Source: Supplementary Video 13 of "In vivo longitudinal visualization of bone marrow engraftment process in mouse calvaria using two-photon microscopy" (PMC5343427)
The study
The authors glue a small glass window onto the skull bone (calvaria) of living mice so that the same bone marrow cavities can be imaged repeatedly by two-photon microscopy over 4 weeks after irradiation and bone marrow transplantation.

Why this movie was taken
It is a time-lapse of one marrow cavity in an anaesthetised wild-type C57BL/6 recipient on day 4 after transplantation. The mouse was lethally irradiated (two 4.8 Gy doses), then given whole marrow cells from DsRed-expressing donors by intravenous injection. Red: transplanted donor cells (DsRed). Green: FITC-dextran, injected intravenously before imaging to label the vasculature. Blue, if visible: bone collagen (second-harmonic signal). The recipient's own cells carry no label. Single panel, one fixed depth, 70 frames at 0.2 frames per second (5 s apart), about 350 s in all. The small field of view is stated as about 258 µm across (about 0.5 µm per pixel); no scale bar or clock is printed.

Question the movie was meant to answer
How do transplanted and recipient cells in the marrow cavity behave over several minutes at this stage, and where is the injected dye?

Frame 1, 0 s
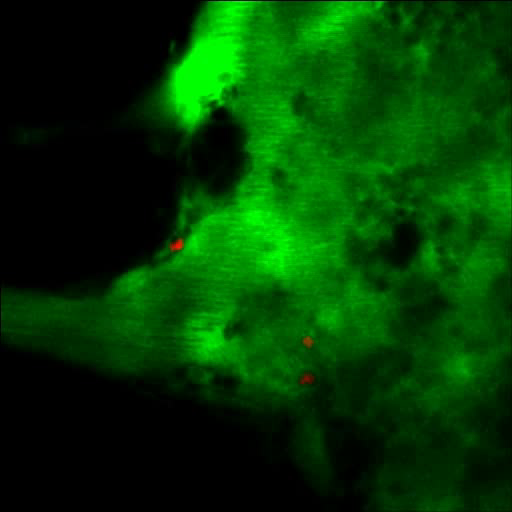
The marrow cavity is a bone-walled space threaded by sinusoids, thin-walled venous vessels that normally carry slow blood past packed blood-forming cells and let cells pass in and out. Lethal irradiation kills most of those cells and, in other studies, dilates sinusoids and makes them leaky. Injected donor cells must leave the blood, lodge in this damaged tissue and divide to rebuild it. The movie tests which cells stay put or move over six minutes, and whether dextran stays within vessels.

On day 4 the cavity looks depleted and sparsely seeded. Only three DsRed donor cells or small clusters, each roughly 6–8 µm across, lie in this plane: one at the bone margin and two deeper. Dextran fills much of the cavity rather than outlining narrow tubes, which fits widened sinusoids, leakage into the tissue, or both. Fine streaks across the brighter regions and the channel between the bone walls probably come from blood cells crossing during the scan, suggesting flow there. Small dark gaps in the dye are probably unlabelled recipient cells. The dye-free oval beside the bone, about 30 by 40 µm, is too large for a single blood cell; it could be an adipocyte or a cell cluster. One frame cannot show whether any cell is moving.

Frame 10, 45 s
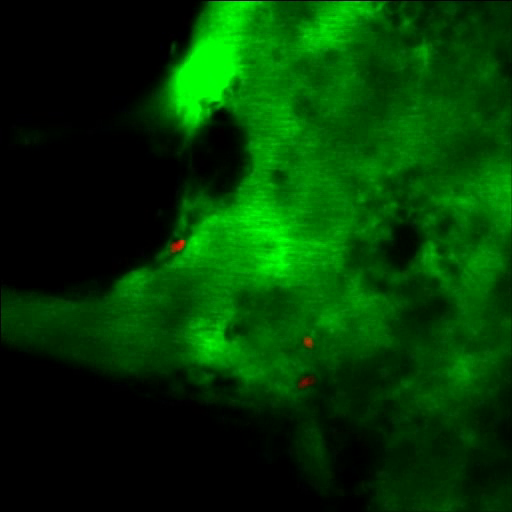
The donor cells already seeded here are mostly holding their positions, which suggests they are lodged in tissue or attached to a vessel wall rather than carried by blood. The cell at the bone margin and the upper of the two deeper cells barely move. The lowest one stretches obliquely and shifts about 2 µm, which could reflect slow crawling or a slight tilt through the focal plane.

A fourth DsRed cell, about as bright as the lowest lodged one, is present only at 30 s, in the streaked dextran band across the dye-filled space from the brightest pool. It was probably a circulating donor cell in a sinusoid, though it could simply have crossed the focal plane.

Some unlabelled cells travel. One round gap, first seen near the large dye-free oval at about 15 s, moves roughly 25 µm toward the cavity's far end by 45 s, slowing after 30 s; a second, seen from 35 s, heads the same way and covers about 8 µm in 10 s. Both average nearly 1 µm/s, far faster than the lodged cells but slower than leukocyte rolling reported in mesenteric veins, about 5–60 µm/s [PMC3919751], so slow rolling or repeated brief adhesion is a plausible reading. A round cell beside the oval stays put. The shifting streaks support continuing blood flow, and dextran is nearly steady, so any leakage largely preceded this interval.

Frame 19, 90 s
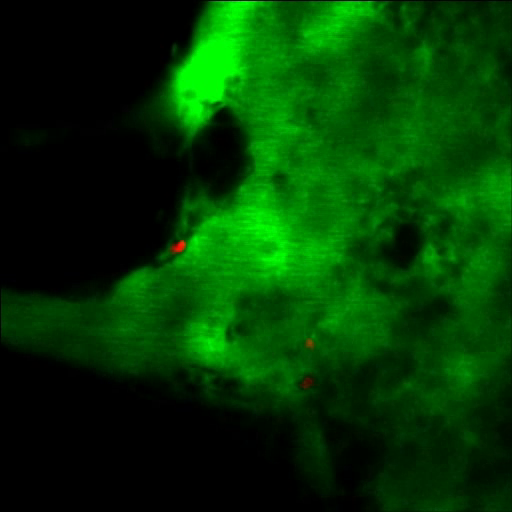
The travelling unlabelled cells leave by the far end of the cavity. The one nearer the brightest pool slips about 13 µm between 50 and 55 s and is then out of view; the other enters the streaked dextran band and crosses it at 1–2 µm/s, reaching the edge of view at 60 s. Two cells moving the same way, with sudden steps, fit blood cells that roll or pause on a sinusoid wall and are then carried off by flow. Other cells stay. The round one beside the large dye-free oval has held its place for 90 s, so it is probably attached or lodged. A broad gap higher up shrinks and fades, leaving a smaller one a few micrometres away by 70 s; cells there may be detaching or moving through the focal plane. In the brightest pool, a new round gap appears near the bone-facing side by 70 s, probably a cell arriving or coming into focus.

The lodged donor cells neither leave nor clearly migrate. All three shift by less than about 1 µm, most of it probably tissue drift. The lowest becomes rounder and has lost about a third of its DsRed, and the upper deep one also dims, through shape change or a small focus shift. This weakens the suggestion that the lowest cell was crawling. Dextran shows no progressive spread.

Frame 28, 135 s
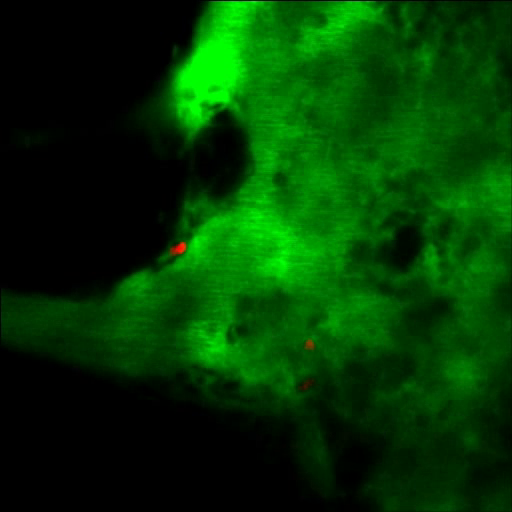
The unlabelled cells now show a range of mobility that the lodged DsRed donor cells do not. In the brightest dextran pool, above the large dye-free oval, one round gap moves from the pool's marrow-facing edge about 10 µm inward over 45 s, while its neighbour on the bone-facing side stays put. That is roughly 13 µm/min, a speed typical of crawling leukocytes in other tissues, so this is probably a white cell moving under its own power, although its identity is unknown. Another cell-sized gap lies just outside the pool, against the oval, by about 115 s.

Across the dye-filled space, a further gap first drifts about 8 µm from 105 to 120 s, then accelerates, covering about 27 µm in the next 15 s as it enters and crosses the streaked band. It follows nearly the same path as a cell that left before 65 s. A slow start followed by nearly 2 µm/s fits a cell rolling or detaching into flow rather than crawling, and the repeated path suggests a sinusoid lumen draining that way.

The round cell beside the oval still holds its place. All three donor cells remain. The lowest keeps dimming, probably by tilting through focus, without net migration. Dextran has not spread; the bone-facing margin of the brightest pool is dimming, by roughly a fifth since 0 s.

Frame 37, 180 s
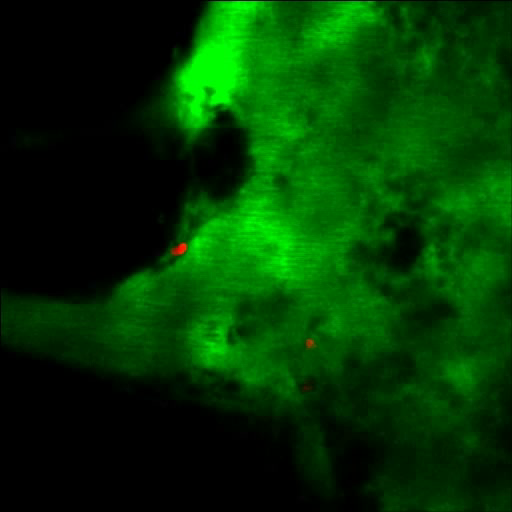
Two kinds of unlabelled cell behaviour separate more clearly in the wide dextran-filled space: some cells are held while others pass through. A round gap about 35 µm beyond the dye-free oval is present at 140 s only, another lies in the streaked band at 150 s only, and a third sits between them at 165 s only. They are probably blood cells carried through a dilated sinusoid, though crossing the focal plane would look the same. The round cell beside the oval has not moved for 180 s, so adhesion or tissue anchorage remains likely. The cell just outside the brightest pool, against the oval, also holds its place through this interval, becoming fainter by 180 s.

In the brightest pool, the crawling cell slows: its gap moves only 2–3 µm, but from about 165 s it lengthens toward the oval's tip. Pausing and changing shape is common in leukocyte migration elsewhere. Its neighbour merges with the pool's ragged bone-facing edge by 180 s.

The three DsRed cells stay lodged. The lowest has lost about three quarters of its signal without migrating, while the one at the bone margin is brighter than at the start, so a slight shift of the plane explains this better than donor death. The continued dimming of the pool's bone-facing margin probably has the same cause; dextran shows no spread elsewhere.

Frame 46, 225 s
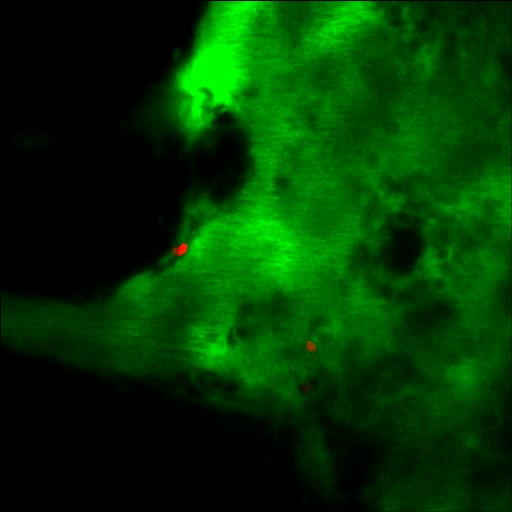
The crawling unlabelled cell in the brightest dextran pool is changing shape while staying almost in place. Its gap, already lengthening, curves into a hook roughly 10 µm long by 200 s and keeps that form to 225 s, while the neighbour on the bone-facing side remains as a notch in the pool's edge. The hook develops continuously from the single inner gap, so one leukocyte bending or extending a process is likelier than two cells joining, although a cell touching the oval's tip cannot be excluded.

A second unlabelled cell also crawls. The one held just outside the pool, against the oval, elongates around 195–205 s and moves about 6 µm along the pool's marrow-facing edge by 225 s, rounding up again. That is roughly 8 µm/min and against the direction of tissue drift, so it is probably moving under its own power along a surface. The round cell beside the large oval remains held after 225 s.

That cell and the upper deep donor cell both shift about 1.5 µm in a similar direction, and the dark space deeper in the marrow becomes rounder, so slight tissue or focus drift is likelier than migration there. The donor cells stay lodged, the lowest now very dim. Dextran shows no further spread, while the pool's bone-facing margin keeps fading.

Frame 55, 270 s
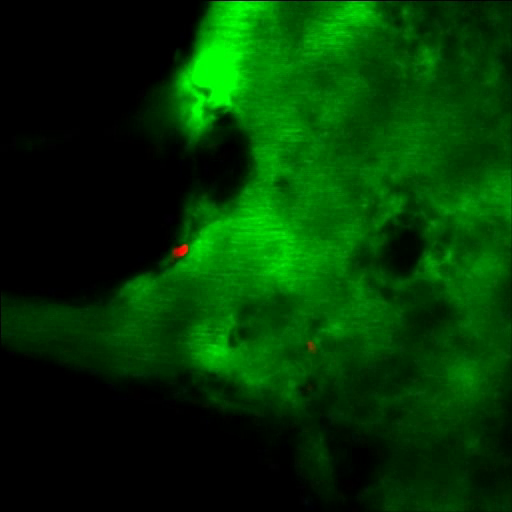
The unlabelled leukocyte in the brightest dextran pool begins to move again: its hook opens from about 255 s into a thin oblique gap about 10 µm long by 270 s, extending toward the pool's bone-facing edge. This fits a cell stretching ahead of migration, though a small tilt through focus could contribute.

The second crawler, just outside the pool, moves a further 6 µm or so along the pool's marrow-facing edge until 265 s, then is abruptly gone at 270 s. Having stayed for more than two minutes, it was adherent rather than passing; detachment into the flow fits its sudden loss, but dropping out of focus is possible.

Farther into the dye-filled space another unlabelled cell leaves by the far end: from 235 to 250 s a gap travels about 45 µm, accelerating to about 4 µm/s as it enters the streaked band. It is at least the third cell to take this path, which strengthens the reading of a perfused sinusoid with flow in that direction. The round cell beside the oval remains held after 270 s.

The donor cell at the bone margin stays bright and lodged. Both deeper donor cells dim in place, the lowest almost to background inside a small dye-free gap, so a slight focus change is likelier than departure or death. Dextran shows no spread; the pool's bone-facing margin is now about 40% dimmer than at the start.

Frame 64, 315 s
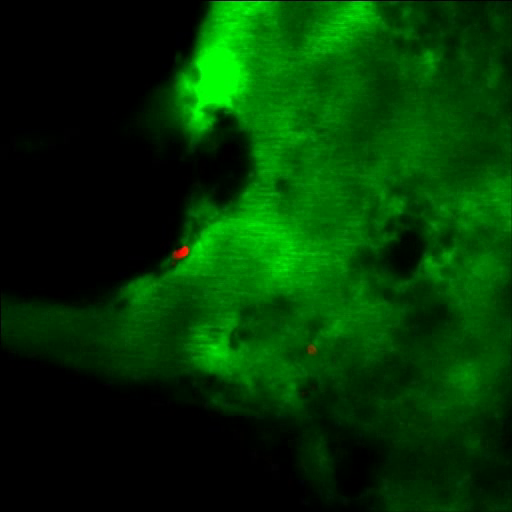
The unlabelled leukocyte in the brightest dextran pool migrates toward and along the pool's bone-facing edge. Its stretched gap slides obliquely from 270 to 295 s, the trailing end pulls in between 300 and 305 s, and by 310–315 s the cell is a compact notch in that edge, with dye filling the space it held. The gap's centre moves about 8 µm in 45 s, near 11 µm/min, and this sequence of stretching forward and then retracting the rear is typical of amoeboid leukocyte crawling elsewhere. Tissue drift is too small to explain it: the lodged cells move only about 1–2 µm, together. A separate notch nearer the oval is probably the neighbouring cell, which has stayed.

Elsewhere, holding and transit continue. The round cell beside the oval has now stayed for 315 s, while a small gap higher in the dye-filled space is present only at 280 s and another at the edge of the streaked band only at 290 s, as expected of passing blood cells.

The donor cell at the bone margin and the upper deep one remain lodged. The lowest has lost its visible DsRed; its dye-free space persists and now shows two adjoining round gaps, so it probably sank out of focus rather than left. Dextran still shows no spread.

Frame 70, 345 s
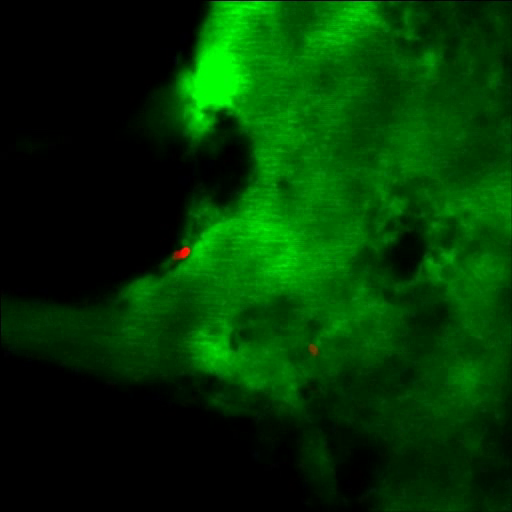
The unlabelled leukocyte in the brightest dextran pool is probably leaving the dye. Its compact notch slides a few micrometres farther along the bone-facing edge to 330 s, then narrows and merges with the dye-free margin by 345 s, while the neighbour's notch becomes shallow. That fits continued crawling out of the pool toward the bone-facing tissue, but sinking out of focus would look the same.

Transit through the wide dye-filled space is sparse now, with only a faint, brief gap around 320 s, which could be a passing blood cell or a fluctuation in the dye. The round cell beside the oval has held throughout, for 345 s, so it is firmly retained.

The donor cells at the bone margin and the upper deep site remain lodged, with only small outline changes. The lowest stays without visible DsRed, and its dye-free gap persists.

Dextran never spreads progressively, though the pool's bone-facing margin has faded by over 40% since the start, probably as the plane shifted. Streaked regions are probably sinusoids with flowing blood, since cells were also seen travelling through them; mottled, weakly streaked dye around the deeper donors could be earlier leakage. Without a vessel-wall marker, that division is a guess, and six minutes cannot show whether the lodged cells will engraft.

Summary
After lethal irradiation, transplanted cells must lodge in marrow threaded by sinusoids that dilate and leak dextran [PMC8825582, PMC11499237]. On day 4 this cavity held three DsRed donor cells or small clusters. All stayed lodged: the bone-margin and upper deep cells shifted about 4–5 µm from 0 to 345 s together with their surroundings, so this is tissue drift. The lowest donor dimmed steadily from about 60 s and lost visible DsRed by about 285 s, while the bone-margin donor brightened by about 40%; a shift of the imaged plane explains both. A fourth donor cell was visible only at 30 s.

Unlabelled cells behaved in three ways. One beside the large oval was held for 345 s. Two crawled: one entered the brightest dextran pool (about 13 µm/min, 90–135 s), paused as a hook, then crossed to its bone-facing edge (about 11 µm/min, 270–315 s) and was lost by 345 s; the other followed the pool's outer edge until 265 s. Others travelled at about 1–4 µm/s or appeared in single frames. Dextran never spread progressively; the brightest pool's bone-facing margin faded by over 40% while deeper tissue stayed constant, so focus drift is likelier than clearance.

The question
The movie answers partly. Donor cells are retained over six minutes, except that the lowest cannot be followed to the end. Unlabelled cells, presumably mostly recipient, include retained, crawling and travelling ones. In one plane with focus drift, departure and sinking look alike, and donor cells lacking DsRed would be miscounted.

Dextran fills much of the cavity from 0 s, whereas in the study's normal-marrow movie it is mostly confined to branching vessels. Streaking is strong in the wide dye-filled space, as inside those normal vessels, and nearly absent around the three donors, so the wide space is probably flowing sinusoid and the donors probably sit outside fast flow. Saturation hides any streaks in the brightest pool, and no vessel-wall marker confirms the boundary. Engraftment itself cannot be judged here.

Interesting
Three unlabelled cells (35–60, 105–135 and 235–250 s) took nearly the same path into the streaked band, each speeding up as it went, and the brief donor cell appeared in that band too. This suggests a draining sinusoid where cells roll or pause before release (moderate confidence). At 1–4 µm/s they are slower than rolling reported in mesenteric veins, about 5–60 µm/s [PMC3919751]. Faster imaging with a leukocyte and an endothelial label would test this.

The pool crawler stretched, pulled in its rear and slid along the bone-facing edge, as a migrating leukocyte would. Its identity is unknown; a neutrophil or monocyte reporter would settle it.

The study's day-9 movie appears to show this same cavity, with dense DsRed clusters near the two deeper donors' sites and a bone canal joining the brightest pool. Whether those clusters descend from these cells is unknown; daily tracking of individually marked donors would tell. The large oval seems to persist there too, which fits a stable structure such as an adipocyte (moderate to low confidence), testable with a lipid dye.

